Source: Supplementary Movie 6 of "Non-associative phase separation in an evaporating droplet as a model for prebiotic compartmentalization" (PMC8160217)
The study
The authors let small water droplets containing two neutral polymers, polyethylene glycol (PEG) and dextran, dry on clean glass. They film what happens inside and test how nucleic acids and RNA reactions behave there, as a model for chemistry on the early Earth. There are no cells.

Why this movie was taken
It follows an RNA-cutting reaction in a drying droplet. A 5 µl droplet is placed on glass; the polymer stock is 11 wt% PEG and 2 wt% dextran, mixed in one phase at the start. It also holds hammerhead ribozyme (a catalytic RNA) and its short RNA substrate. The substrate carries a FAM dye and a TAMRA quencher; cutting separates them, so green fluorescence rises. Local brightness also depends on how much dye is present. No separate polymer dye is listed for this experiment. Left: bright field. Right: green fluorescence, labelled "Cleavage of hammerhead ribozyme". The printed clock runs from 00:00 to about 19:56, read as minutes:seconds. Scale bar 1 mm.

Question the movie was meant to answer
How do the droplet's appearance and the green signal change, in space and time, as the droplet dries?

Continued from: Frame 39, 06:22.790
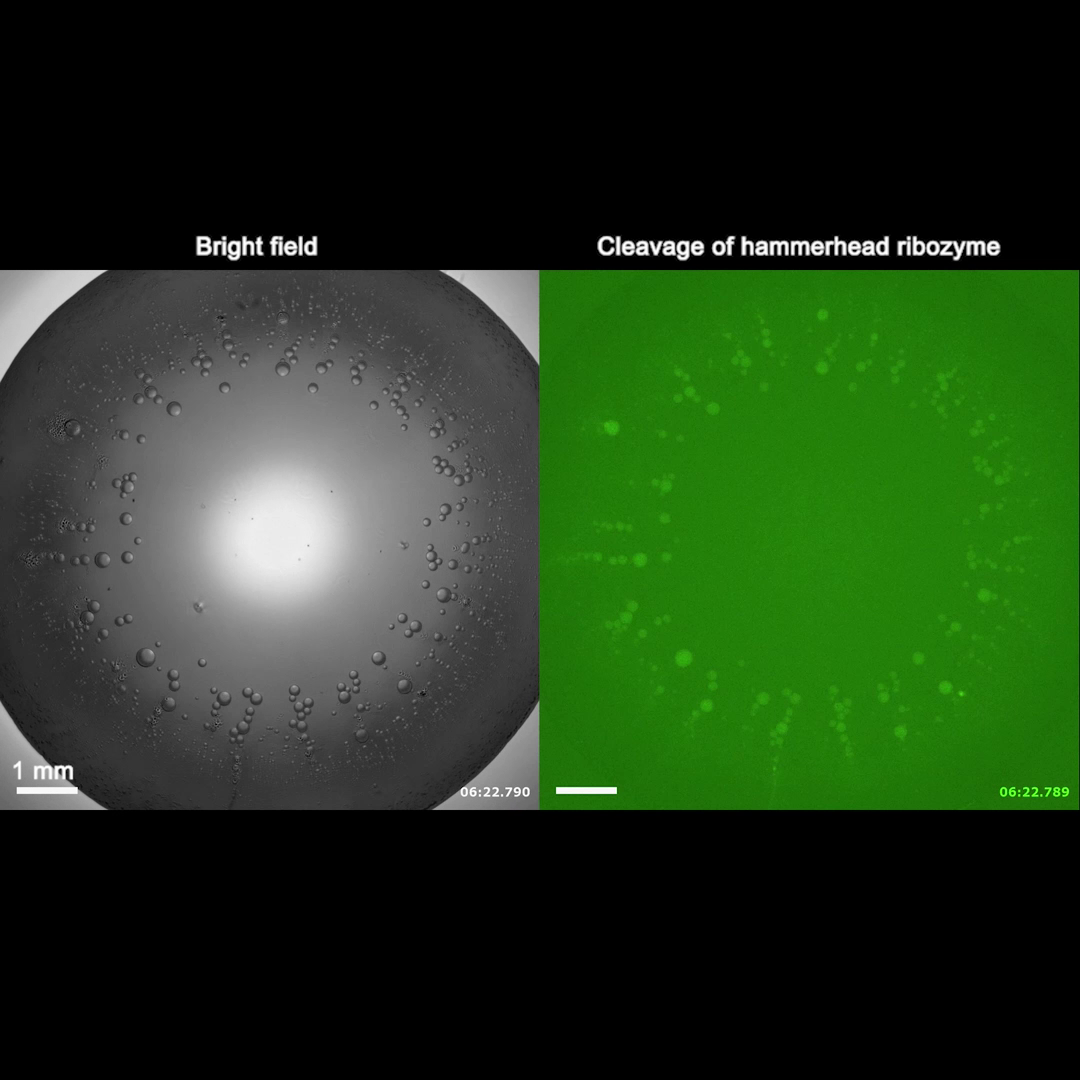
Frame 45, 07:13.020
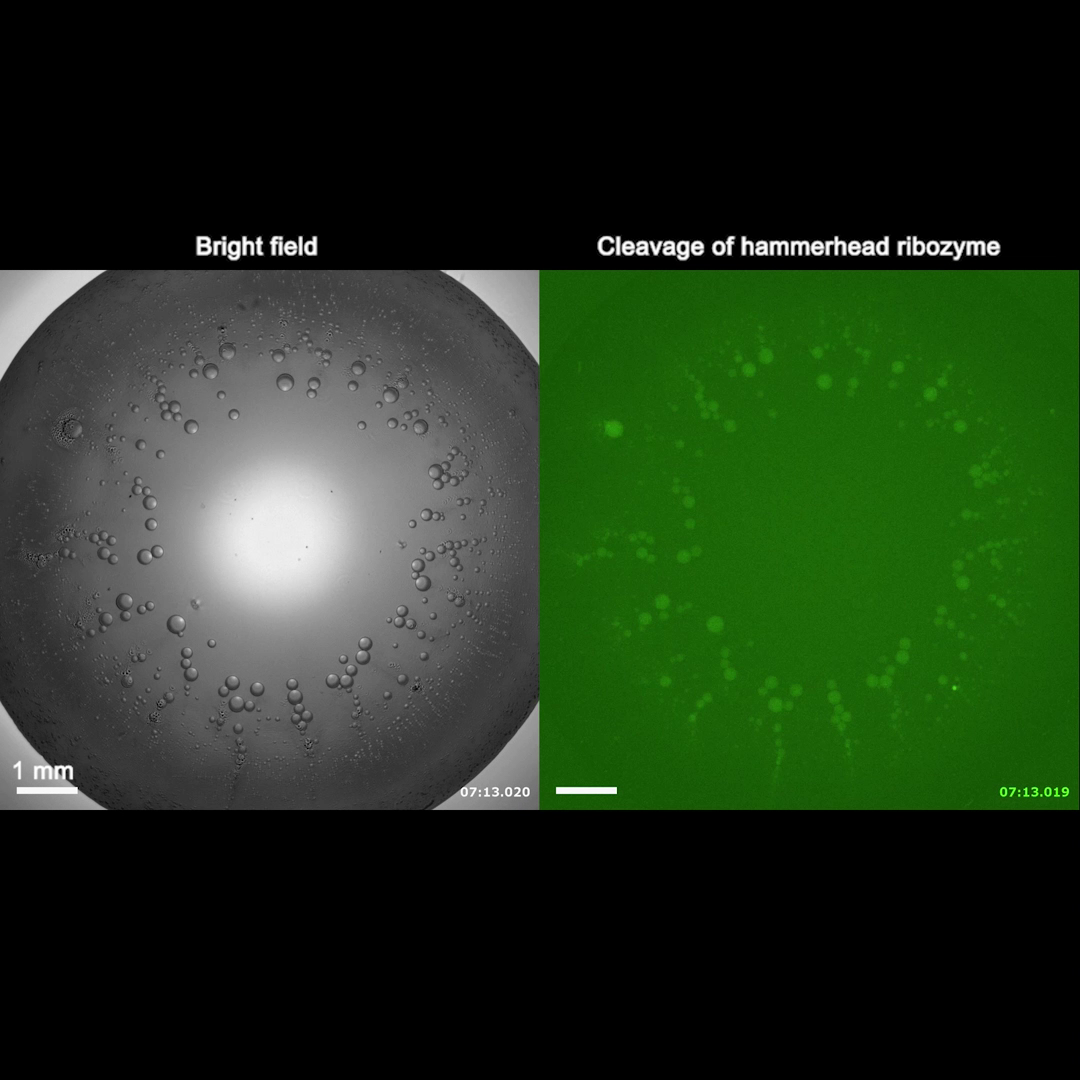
Merging now appears to help dextran-rich droplets break free of the glass, which strengthens my earlier guess. In the outer ring, a touching pair that had barely moved fuses into one droplet. The product stays put for about 10 s, then slides inward by about 0.4 mm in 20 s. A larger droplet feels more push from the flow, though fusion could also disturb its contact with the glass. This is not universal: one large droplet nearer the rim remains pinned, with fine droplets accumulating around it.

The fastest large droplet slows from about 0.2 to 0.1 mm per 10 s as it reaches the front, so the driving flow probably weakens inward. Droplets at the front advance by about 0.2–0.5 mm, unevenly around the ring, but the largest droplets stay near 0.3 mm.

FAM-labelled RNA remains enriched in the droplets. Their summed signal above the surrounding liquid grows by about a fifth, although overall brightness swings up and down with the background; more partitioning, coalescence lifting faint droplets into view, or cleavage could each add to this. The centre is still free of visible droplets.

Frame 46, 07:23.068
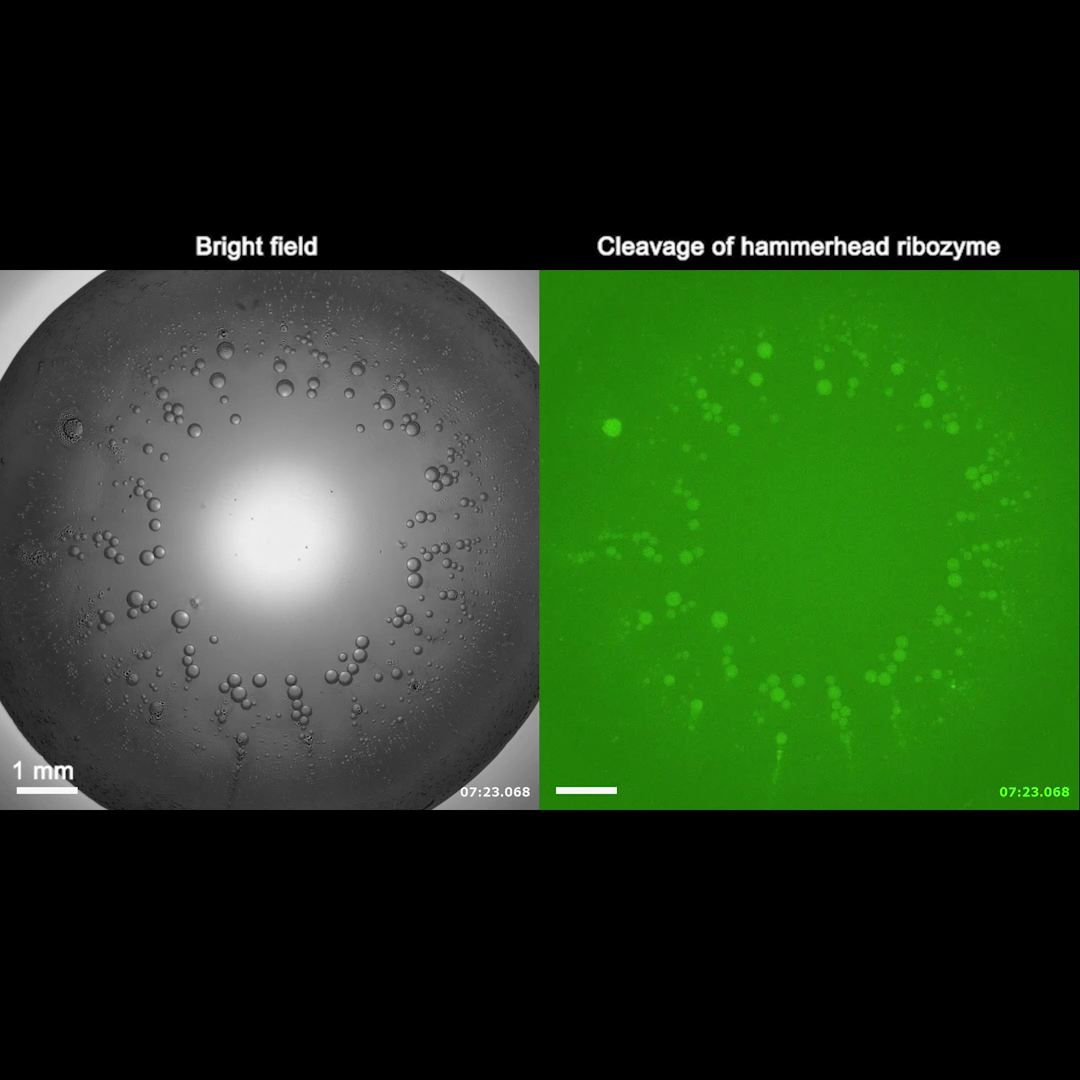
Dextran-rich droplets are still being swept inward, and the outer ring is still consolidating its small droplets into larger ones. On one side, the droplet leading a radial file grows while the small droplets just behind it disappear, so it has probably swallowed them. The product lies about 0.15 mm nearer the rim than the leader did, so fusion with slower or stuck neighbours can pull a droplet outward for a moment against the general drift. A thin FAM-positive tail still runs from it toward the rim, suggesting that RNA-bearing material follows the same path. In a packed cluster elsewhere, one member is visibly larger, consistent with another merger.

Large droplets lagging behind the front cover about 0.2 mm in 10 s, whereas leading ones manage only about 0.1 mm, supporting a flow that weakens inward. The large droplet near the rim stays pinned and keeps a strong FAM signal. The centre remains free of visible droplets.

FAM brightens sharply everywhere, including over bare glass, with droplets and surroundings rising together; this fits changing illumination or display scaling better than a burst of ribozyme cleavage.

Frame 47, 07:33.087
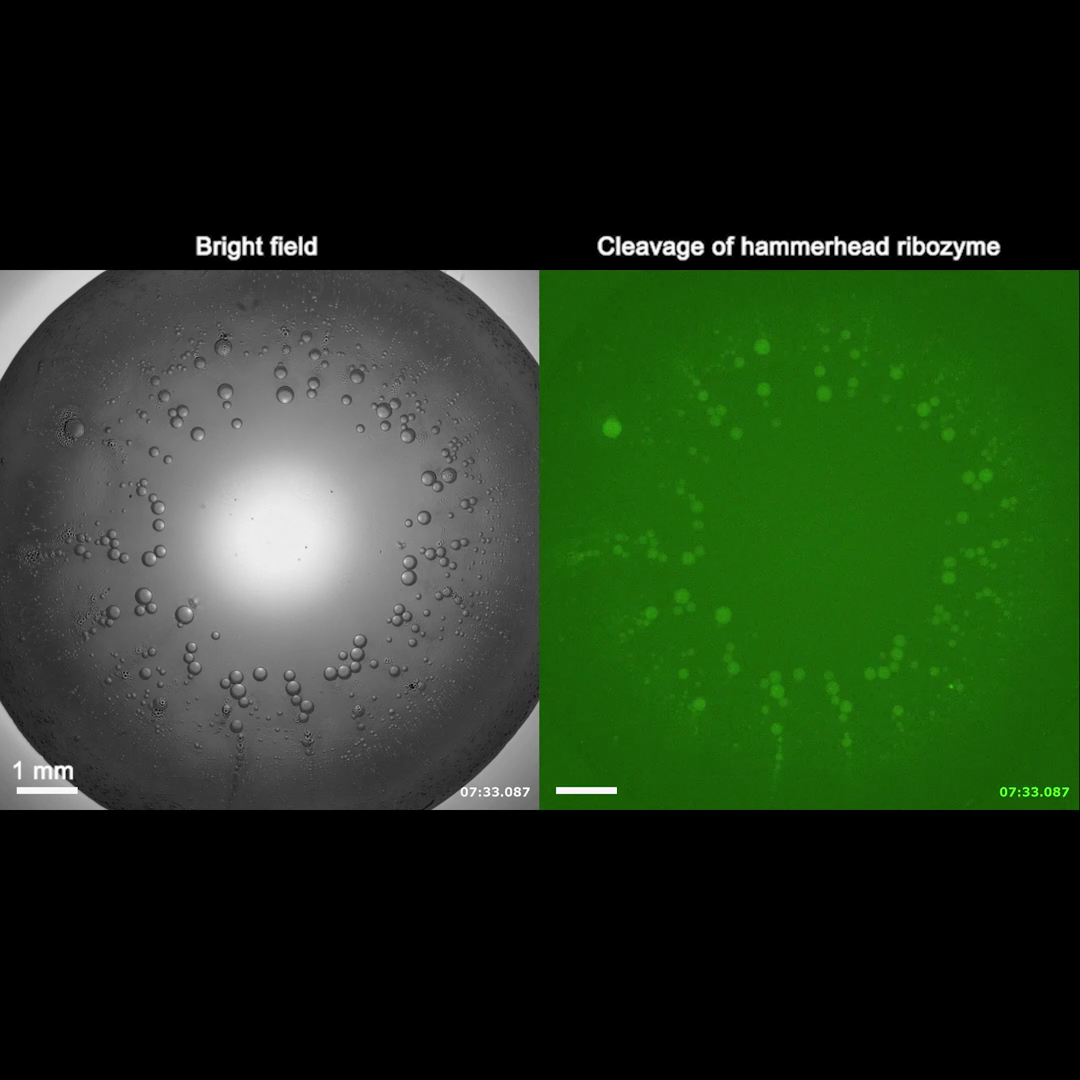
Dextran-rich droplets are still consolidating, and the slowdown toward the centre now seems to set up many of the mergers. Behind the front, a small droplet travels about 0.3 mm in 10 s and closes on a larger neighbour that covers only about 0.15 mm; leading droplets manage roughly 0.1 mm. Such bunching probably holds droplets together long enough for the PEG-rich film between them to drain. In one packed group, three of five members fuse into a single larger droplet, and another cluster behind the front also condenses.

The droplet trailing a FAM-positive tail has moved inward by about 0.2 mm, and the tail now looks beaded. Interfacial tension may be breaking a thin dextran-rich thread into droplets, though they could also be separate droplets following the same path. The large droplet near the rim remains pinned.

FAM falls back everywhere, including over bare glass, so the previous surge was not cleavage. RNA remains enriched in the droplets; the centre is still clear of them.

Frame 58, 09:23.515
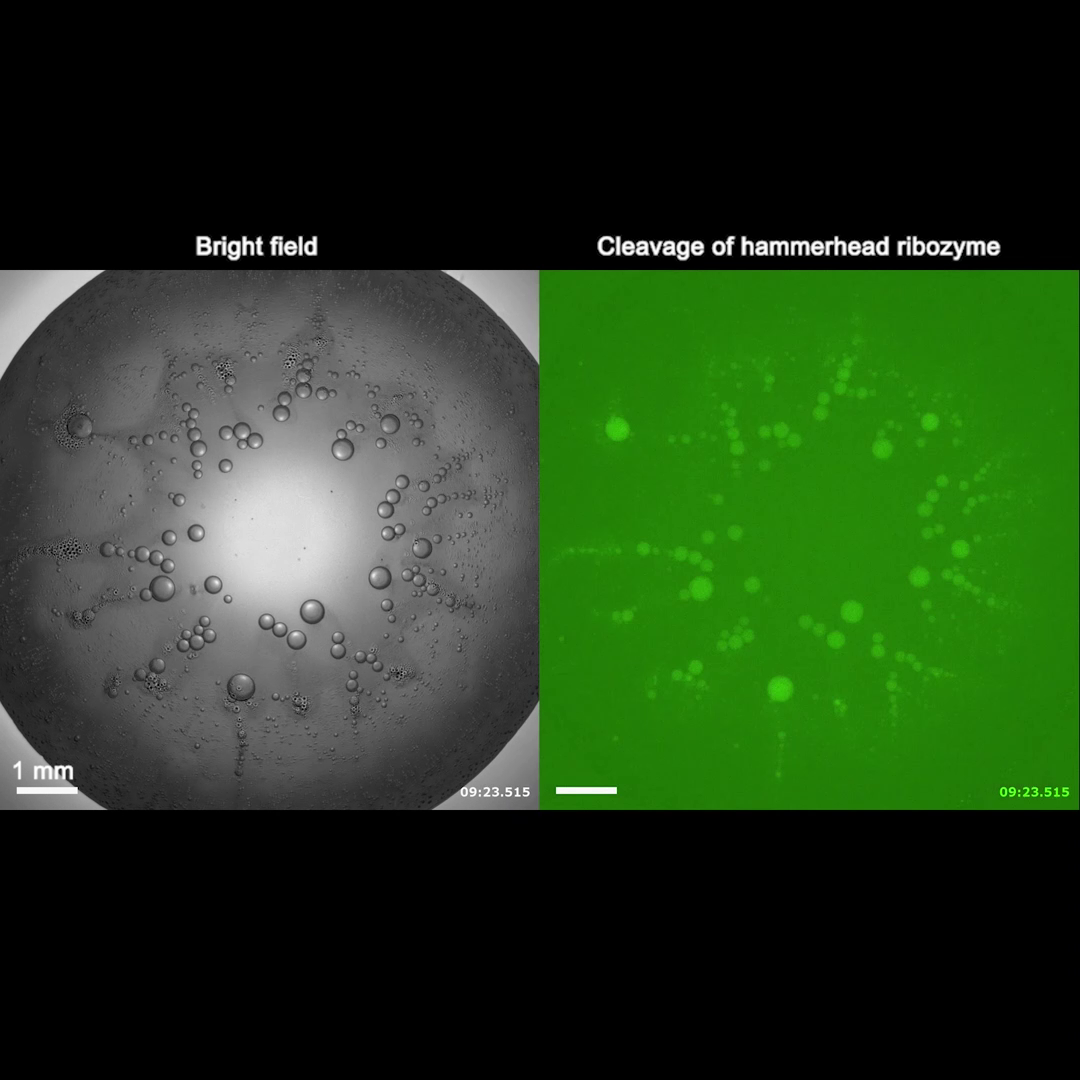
Fusion has become the main way dextran-rich droplets grow, and the RNA they hold is being pooled into fewer, larger compartments. A chain of four at the inner front collapses within about 30 s into one droplet about 0.4 mm wide. Elsewhere, a touching pair is caught as an elongated body, round again within 20 s. The largest droplets now reach about 0.45 mm.

Fusion does not always send droplets inward. Twice, a large droplet joins the beaded chain behind it and ends up about 0.3–0.4 mm nearer the rim within 10 s, with small inclusions inside, before sliding back by a similar distance in the next 10–30 s. The chain is probably held by the glass, so capillary pull draws the product toward it until the inward flow wins.

The four-droplet product slows from roughly 0.15 to 0.08 mm per 10 s as it moves inward, again suggesting a flow that weakens toward the centre, which remains free of droplets. I would revise my reading of the granular patches: several now resemble packed rafts of tiny droplets, probably collected at stuck sites, rather than detachment residue. The pinned droplet near the rim barely moves but has grown.

FAM in the droplets now exceeds their surroundings by more than at 07:33, and the wider ones glow most. The liquid is too shallow for path length to grow with width, so dye accumulation or cleavage could contribute; background still swings over bare glass, and cleavage stays unresolved.

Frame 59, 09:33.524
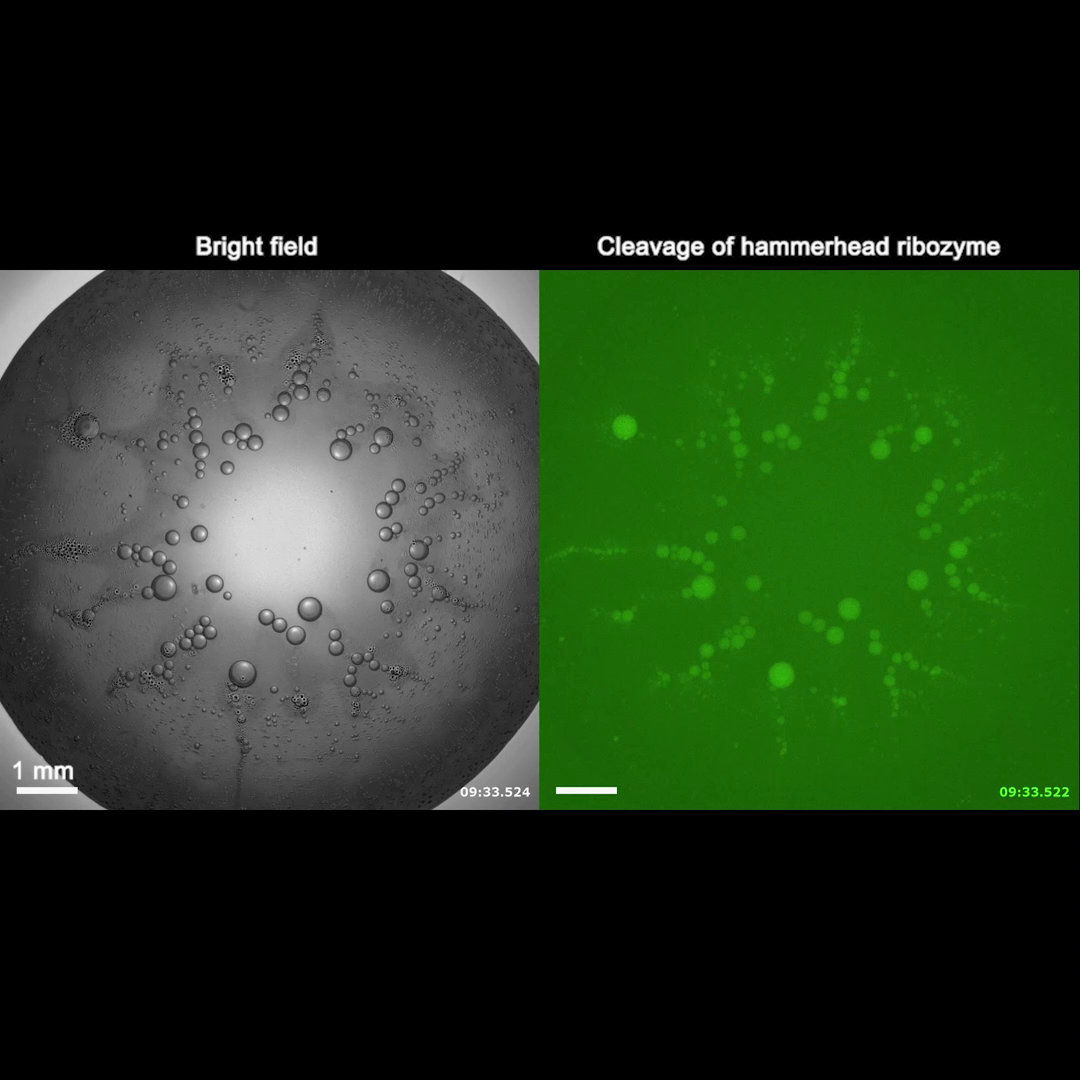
The large dextran-rich droplet near the rim now seems to be working free of the glass. It moves about 0.1 mm inward in 10 s while the raft of tiny droplets around it stays largely behind, so its pinning now looks temporary too. Its size hardly changes, so no sudden merger explains the release; earlier growth may have increased the flow's push until it exceeded the hold on the glass.

Elsewhere, transport keeps bunching droplets without a clear fusion among the large ones. Droplets behind the front cover about 0.2–0.3 mm and close on slower neighbours, whereas most leading droplets manage 0.05 mm or less. The inward flow therefore still appears to fade toward the droplet-free centre. Packed clusters persist, suggesting that draining the PEG-rich film between droplets takes longer than 10 s.

FAM dims across droplets and background together, which fits illumination or display scaling; RNA stays enriched in the droplets, but cleavage remains unresolved.

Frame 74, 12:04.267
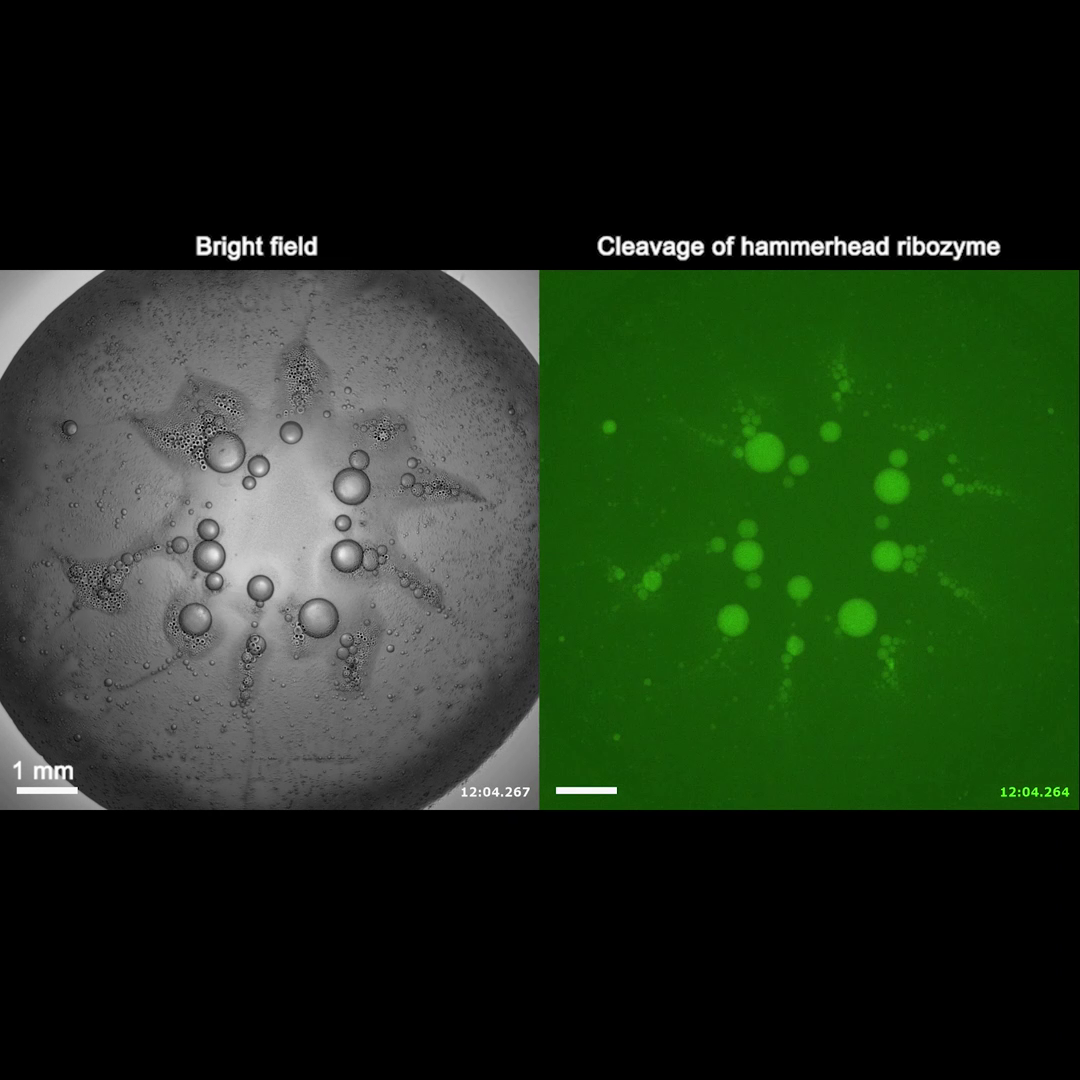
Dextran-rich droplets have pooled their RNA into about ten large compartments, the largest about 0.65 mm wide. The formerly pinned rim droplet breaks free, runs about 1 mm inward in 20 s, then slows as it joins a cluster and later merges into one of these giants. Another fusion is caught as an elongated body that rounds up. The front narrows the clear centre from about 3 to 2 mm across, while a new droplet grows near the vacated rim site.

FAM contrast now rises: the background dims, but droplets stay bright, and even ones of similar size to earlier examples stand out more. Height alone therefore explains this less well; further RNA concentration or cleavage could contribute. The released droplet was brighter than comparable neighbours before merging, so compartments probably differ in dye concentration or extent of reaction.

Rafts of tiny droplets now fill angular patches tapering toward the rim, perhaps dextran-rich material spreading on the glass. Their weak FAM suggests thin layers, though trapped PEG-rich droplets are possible.

